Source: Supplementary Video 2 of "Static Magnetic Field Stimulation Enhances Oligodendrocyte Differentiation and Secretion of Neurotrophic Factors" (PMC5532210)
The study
The authors expose cultured human oligodendrocyte precursor cells (OPCs), made from induced pluripotent stem cells, to a 0.3 T static magnetic field for 2 hours a day over 2 weeks. They compare them with unexposed cells for differentiation, myelination, secreted factors and calcium.

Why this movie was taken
It is one of four representative calcium imaging videos. The OPCs are loaded with Fluo-4 AM (green, brighter when intracellular calcium rises) and filmed on a confocal microscope for 2 min, one frame every 5 s. KCl (15 mM), used to depolarise the membrane, is added at 30 s, about frame 7 if the file holds the whole recording. The experiments included field-exposed and control OPCs, each with or without the L-type calcium channel blocker nifedipine (10 µM, 15 min before imaging); the caption does not say which condition this video shows. Single panel; no printed clock or scale bar.

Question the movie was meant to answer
Does intracellular calcium in these OPCs change after KCl is added, and if so in which cells, how strongly and for how long?

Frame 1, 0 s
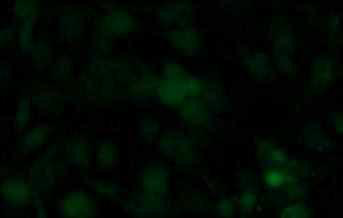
These are human oligodendrocyte precursor cells, the progenitors that mature into the myelin-forming cells of the central nervous system. At rest, an OPC keeps its cytosolic calcium near 100 nM: potassium channels hold the membrane strongly negative, voltage-gated calcium channels stay mostly shut, and pumps move calcium out of the cell or into the ER. In other OPC preparations, raised potassium depolarises the membrane and opens these channels, L-type ones included, and the calcium that enters can influence process growth and maturation. Adding 15 mM KCl will test that route. Nifedipine, if present here, should blunt the L-type share, though calcium released from stores could add to any rise.

Before KCl, the population looks quiet: most somata hold only faint Fluo-4 signal, as expected for low resting calcium. The cells are not uniform, however. A central cluster is moderately brighter, and one small, rounded cell in a group near the lower edge is brightest. That cell may have higher resting calcium, perhaps from spontaneous activity or stress, but Fluo-4 is a single-wavelength dye, so heavier loading or a thicker cell body would look the same. Each cell's later change from its own baseline will therefore say more than its brightness now.

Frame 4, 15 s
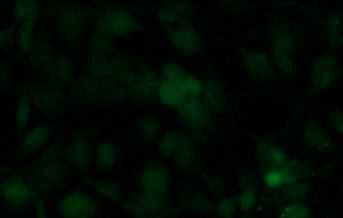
The OPCs stay at rest over these 15 s, with KCl still to come: no single soma breaks away from the others, and no calcium wave passes between neighbours. Fluo-4 does creep up, by roughly 8% across nearly the whole field. A change shared by every cell in proportion is unlikely to be signalling between cells. It could be resting calcium edging upward, loaded dye still being freed by esterases, or slow focus or lamp drift. Otherwise calcium leaking in is probably being matched by pumps moving it out, giving a nearly flat baseline for the depolarisation test.

The small rounded cell in the lower group remains the brightest, and the central cluster keeps its moderate signal, both creeping up only with the rest. That weakens the idea that a passing spontaneous transient made either of them bright at the start. Heavier dye loading, a thicker soma or a lasting rise in resting calcium fits better, and the movie cannot yet separate these. Transients shorter than the 5 s sampling, or small ones lost in the compressed dim signal, could still have been missed.

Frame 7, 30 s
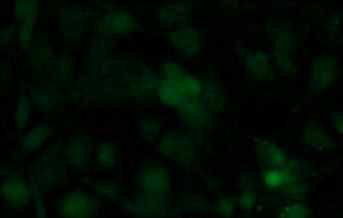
The OPCs reach the planned moment of KCl addition without a cell-specific response. Fluo-4 keeps creeping up by about another 10% over these 15 s, in the central cluster, the small rounded cell of the lower group and the unresponsive-looking somata alike. Because the rise is shared, I would not call it the start of a response in the cluster. It does mean the resting level is drifting, so later small changes must be judged against neighbouring cells.

This does not yet mean the cells are unresponsive. Voltage-gated calcium channels open within milliseconds of depolarisation and Fluo-4 follows quickly, so any lag would probably reflect the moment of addition or potassium mixing down to the cells. The stimulus is also mild: assuming typical internal potassium, 15–20 mM outside would move the potassium equilibrium potential only to about −60 to −50 mV, near the foot of L-type activation. In NG2 glia in slices, calcium signals carried largely by low-threshold T- and R-type channels appeared only beyond −50 to −40 mV (PMC5052029). A modest or patchy response is therefore plausible even without nifedipine.

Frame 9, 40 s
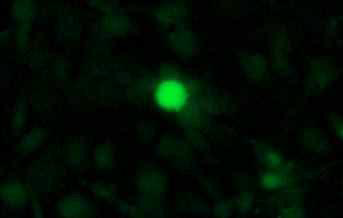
One cell in the central cluster now gives an abrupt, very strong Fluo-4 signal, about four times its level 5 s earlier, and is the first clear candidate response to KCl. The whole field jumps slightly in the same 5 s, which probably marks the moment fluid actually went in, so the rise may have almost no lag. Fast calcium entry through depolarisation-opened channels, perhaps amplified by store release, could do this. So could mechanical stimulation of one exposed cell by the addition itself. The rounded soma is filled almost evenly, close to saturation, so its true peak is unknown.

Most other somata stay at baseline or dim slightly, as does the bright cell in the lower group. Either most cells stay below channel threshold or lack enough channels, or nifedipine is blocking them. Two dim cells above the cluster, toward the field edge, look a little brighter, but some cells also change sharpness with the jump, so this is not yet a response.

I would be cautious about the first cell too. A loosely attached, dye-rich or damaged round cell moving into focus could look the same. Whether the signal decays in place should help decide.

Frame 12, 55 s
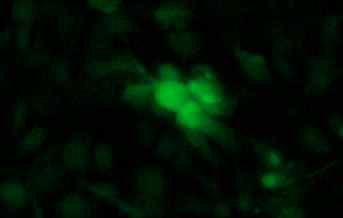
The central OPCs now respond one after another, as if a calcium signal were spreading outward from the first cell. As that soma decays in place, the adjoining cell on its lower right brightens, faintly at 45 s and clearly by 50 s. The cluster's right-hand lobe jumps between 50 and 55 s, and the left-hand cell and processes radiating from the cluster have begun to rise too. The decay in place weakens my idea of a loose cell drifting into focus.

Bath potassium alone should depolarise close neighbours almost together, so this roughly 5–15 s lag suggests local relay. In cultured astrocytes, gap junctions and extracellular ATP both carry such waves after a single cell is touched (PMC5640625); here either is a guess, as are differing channel thresholds. A damaged first cell could also lose dye while releasing ATP or potassium.

Outside the cluster, one cell to its upper right brightens modestly by 55 s. Two dim cells well above the cluster have roughly doubled their resting signal, rising from 40 to 50 s while nearer cells were only starting. They fit direct depolarisation, or relay from beyond the field, better than a single wave from the first cell. Most others, including the lower group, stay near baseline. Nifedipine therefore remains undecided: store release could drive such a wave even with L-type channels blocked.

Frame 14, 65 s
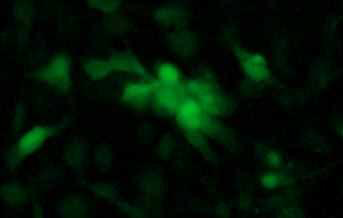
The calcium response now reaches OPCs well outside the cluster, while its earliest responders recover. The first cell keeps dimming and the cluster's right-hand lobe falls too, as expected if pumps are clearing calcium, though dye loss could contribute. The lower-right neighbour stays high. The small upper soma and left-hand cell brighten by 60 s and further by 65 s, as do the elongated cell beyond them and the separate cell to the upper right.

Farther left, a triangular cell begins to rise at 60 s, and a spindle-shaped one brightens mostly between 60 and 65 s, filling its soma and the base of a process. This roughly near-to-far order supports outward relay. With no visible contact, a diffusible signal such as ATP is plausible, but unseen thin processes or uneven potassium mixing could also explain it.

Closer somata below the cluster and the lower group stay flat, so responsiveness probably differs between cells. Nifedipine remains undecided.

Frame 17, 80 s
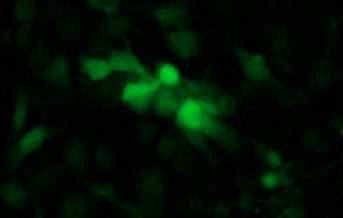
The OPCs now separate into brief and sustained responders. The triangular cell on the far left, which began rising only at 60 s, has lost about three quarters of its rise by 80 s. The separate upper-right cell and the left-hand spindle-shaped cell have lost more than half of theirs, and the first responder and the cluster's right-hand lobe also fall. Meanwhile the small upper soma, the left-hand cell with its process, and the rounded end of the elongated cell keep brightening, and the lower-right neighbour stays high. Unresponsive cells fade by some 15%, but opposite changes in one field argue against bleaching or a global focus shift as the main cause.

If KCl is still in the bath, so fast a fall suggests channel inactivation or a store-release pulse cleared by pumps. Sustained cells may have continuing entry through L-type or store-operated channels, or slower clearance.

A thin cell just above the spindle-shaped one joins late, brightening by 75–80 s, consistent with local relay. A dim cell above the cluster also joins weakly at about 70 s, although it lies closer to the first responder than several cells that rose earlier. With the distant triangular cell recovering while nearer cells still climb, distance alone clearly does not set the timing. The lower group stays nearly flat, and nifedipine remains undecided.

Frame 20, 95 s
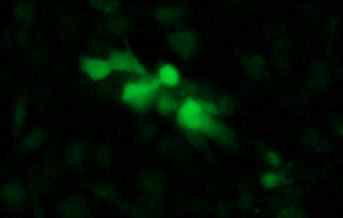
The OPC response now stops spreading and becomes confined largely to the central cluster: I see no new responders, and the outlying cells clear their calcium. The separate upper-right cell and the spindle-shaped cell fall step by step to near baseline by 90–95 s, roughly 30–40 s after each rose. The triangular cell drops below its pre-KCl signal, the thin late responder is fading by 95 s, and the dim responders above the cluster decline slowly. If KCl remains in the bath, depolarisation alone is not keeping calcium high in these cells, which fits channel inactivation or a brief store release followed by pump and exchanger clearance.

In the cluster, the small upper soma, its left-hand neighbour and the lower-right cell hold their signal, and the elongated cell's rounded end climbs by about a quarter. Continued L-type or store-operated entry, or signalling between touching cells, could sustain this. In touched astrocyte cultures the same split appears: a lasting rise near the first cell, carried by gap junctions and needing external calcium, and a brief one farther out, carried by ATP (PMC5640625). Overload in stressed cells is also possible, and near-saturated dye could hide a slow decline in the brightest.

Unresponsive cells fade by about a fifth while the lower group slips less. Bleaching or focus loss may therefore lower the end level, but it is too slow to explain the outlying cells' decay. Nifedipine remains undecided.

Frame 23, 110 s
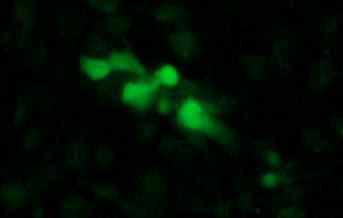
The OPC response settles into a plateau in a few connected cells while calcium clearance finishes elsewhere. The lower-right cell has now stayed high for about 60 s and the small upper soma for about 50 s. The left-hand cell, still linked to that soma by a bright process, also holds, and the elongated cell's rounded end climbs more slowly, by under 10%. A plateau suggests that calcium entry now roughly balances extrusion, perhaps through L-type channels that stay partly open at a mild depolarisation, or through store-operated channels. Impaired extrusion in stressed cells or near-saturated Fluo-4 remains possible.

The first responder shrinks to a small, dim patch, and the cluster's right-hand lobe returns to about its resting signal. The separate upper-right cell and the spindle-shaped cell now lie near half their pre-KCl level. That need not mean they lost dye or overshot in clearing calcium, because many cells that never responded have faded about as far. Bleaching or slow focus loss is therefore the simpler reading, and pumps could account for the rest. Only the triangular cell falls clearly further.

No new cell joins and the lower group stays nearly steady, so the relay appears spent. Nifedipine remains undecided without the paired recordings.

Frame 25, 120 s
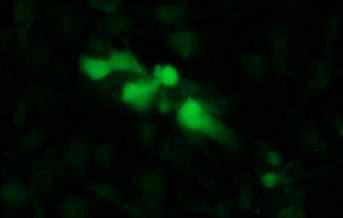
The plateau OPCs still hold high calcium at 120 s, about 90 s after the planned KCl addition, and one may now be showing strain. The small upper soma, high for about 60 s, pushes out a rounded knob on its left side: a faint shoulder at 110 s, a distinct bump at 115 s and a clearer lobe at 120 s. This speed fits a membrane bleb. In other cells, sustained calcium can weaken the attachment of membrane to cortical actin and drive contraction, so the knob modestly supports overload over a healthy plateau. A process end changing shape or a small overlapping cell could look the same.

The first responder fades further, through clearance or dye loss, and no new cell joins. Over the movie, then, calcium rose strongly but in only a minority of cells: some recovered within 20–40 s, while a few clustered cells stayed high to the end. This pattern alone cannot identify the nifedipine or field condition.

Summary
OPCs normally keep cytosolic calcium low by balancing small leaks with pumps. Raised potassium should depolarise them and open voltage-gated calcium channels, while calcium stores and signals between cells can add to the rise. Here Fluo-4 crept up by about 20% across the whole field from 0 to 35 s, with no cell-specific response. At 40 s one central cell became intensely bright, in the same interval as a small jump of the field that probably marks the actual addition. Its lower-right neighbour followed at 45–50 s, other cluster cells at about 50–65 s, and several outlying cells at 55–80 s. This roughly outward order suggests local relay. It is not the whole story: two dim cells above the cluster rose weakly by 40–50 s, a closer one only at about 70 s, and a distant triangular cell responded before some nearer ones peaked.

The responses then diverged. The triangular, spindle-shaped and upper-right cells returned to near baseline within about 20–40 s, probably as pumps cleared calcium. The lower-right neighbour, small upper soma, left-hand cell and elongated cell stayed bright to 120 s, suggesting continued entry or impaired clearance. The first responder faded to a small patch. Unresponsive cells also lost nearly half their signal after 35 s, so low late levels elsewhere need not mean dye loss.

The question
Yes: Fluo-4 rose strongly after the planned KCl addition, but in a minority of cells, about ten in and around the central cluster, with about three more rising weakly above it. The 0–35 s frames show the baseline, 40–65 s the onset and spread, 65–95 s recovery in outlying cells, and 95–120 s the persistent signal in the cluster. Most other cells, including the lower group, showed no clear rise.

The movie therefore answers partly. Which cells and how long are fairly clear, but strength is not: raw signal rose about four- to five-fold in the brightest cells, yet Fluo-4 is uncalibrated, bright cells may saturate, and focus shifted near 40 s. Without a vehicle-addition control, KCl cannot be separated from mechanical disturbance. The three companion recordings each show a comparable one-off disturbance at 35–45 s. One has strong rises in about three cells; the other two have none beyond a slight late rise in one cell. If nifedipine blunts the rise, this movie is more likely to be without it, but that is a guess and says nothing about the field condition.

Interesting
First, the strong responses began one after another over about 40 s, suggesting ATP or gap-junction relay rather than simultaneous depolarisation. I am moderately confident of the order, but less so of the mechanism; uneven mixing or mechanical stimulation could explain it. Touching one cultured astrocyte gives a similar pattern, with a lasting rise nearby through gap junctions and a brief one farther out through ATP (PMC5640625). Faster imaging with vehicle addition, apyrase, purinergic blockers or gap-junction blockers would test this.

Second, neighbouring cells differed in recovery, perhaps through different channels, extrusion capacity, coupling or maturation. The difference is clear, its cause uncertain. Ratiometric calcium imaging, KCl washout and nifedipine added during the plateau, followed by lineage-marker staining of the same cells, could separate these.

Third, the first responder shrank to a dim remnant, and the small upper soma gained a knob at 110–120 s. Membrane damage and calcium-driven blebbing are possible, but confidence is low: clearance, field-wide fading, focus, or an overlapping cell could look similar. A calcium-insensitive dye, membrane label and propidium iodide in z-stacks would help.

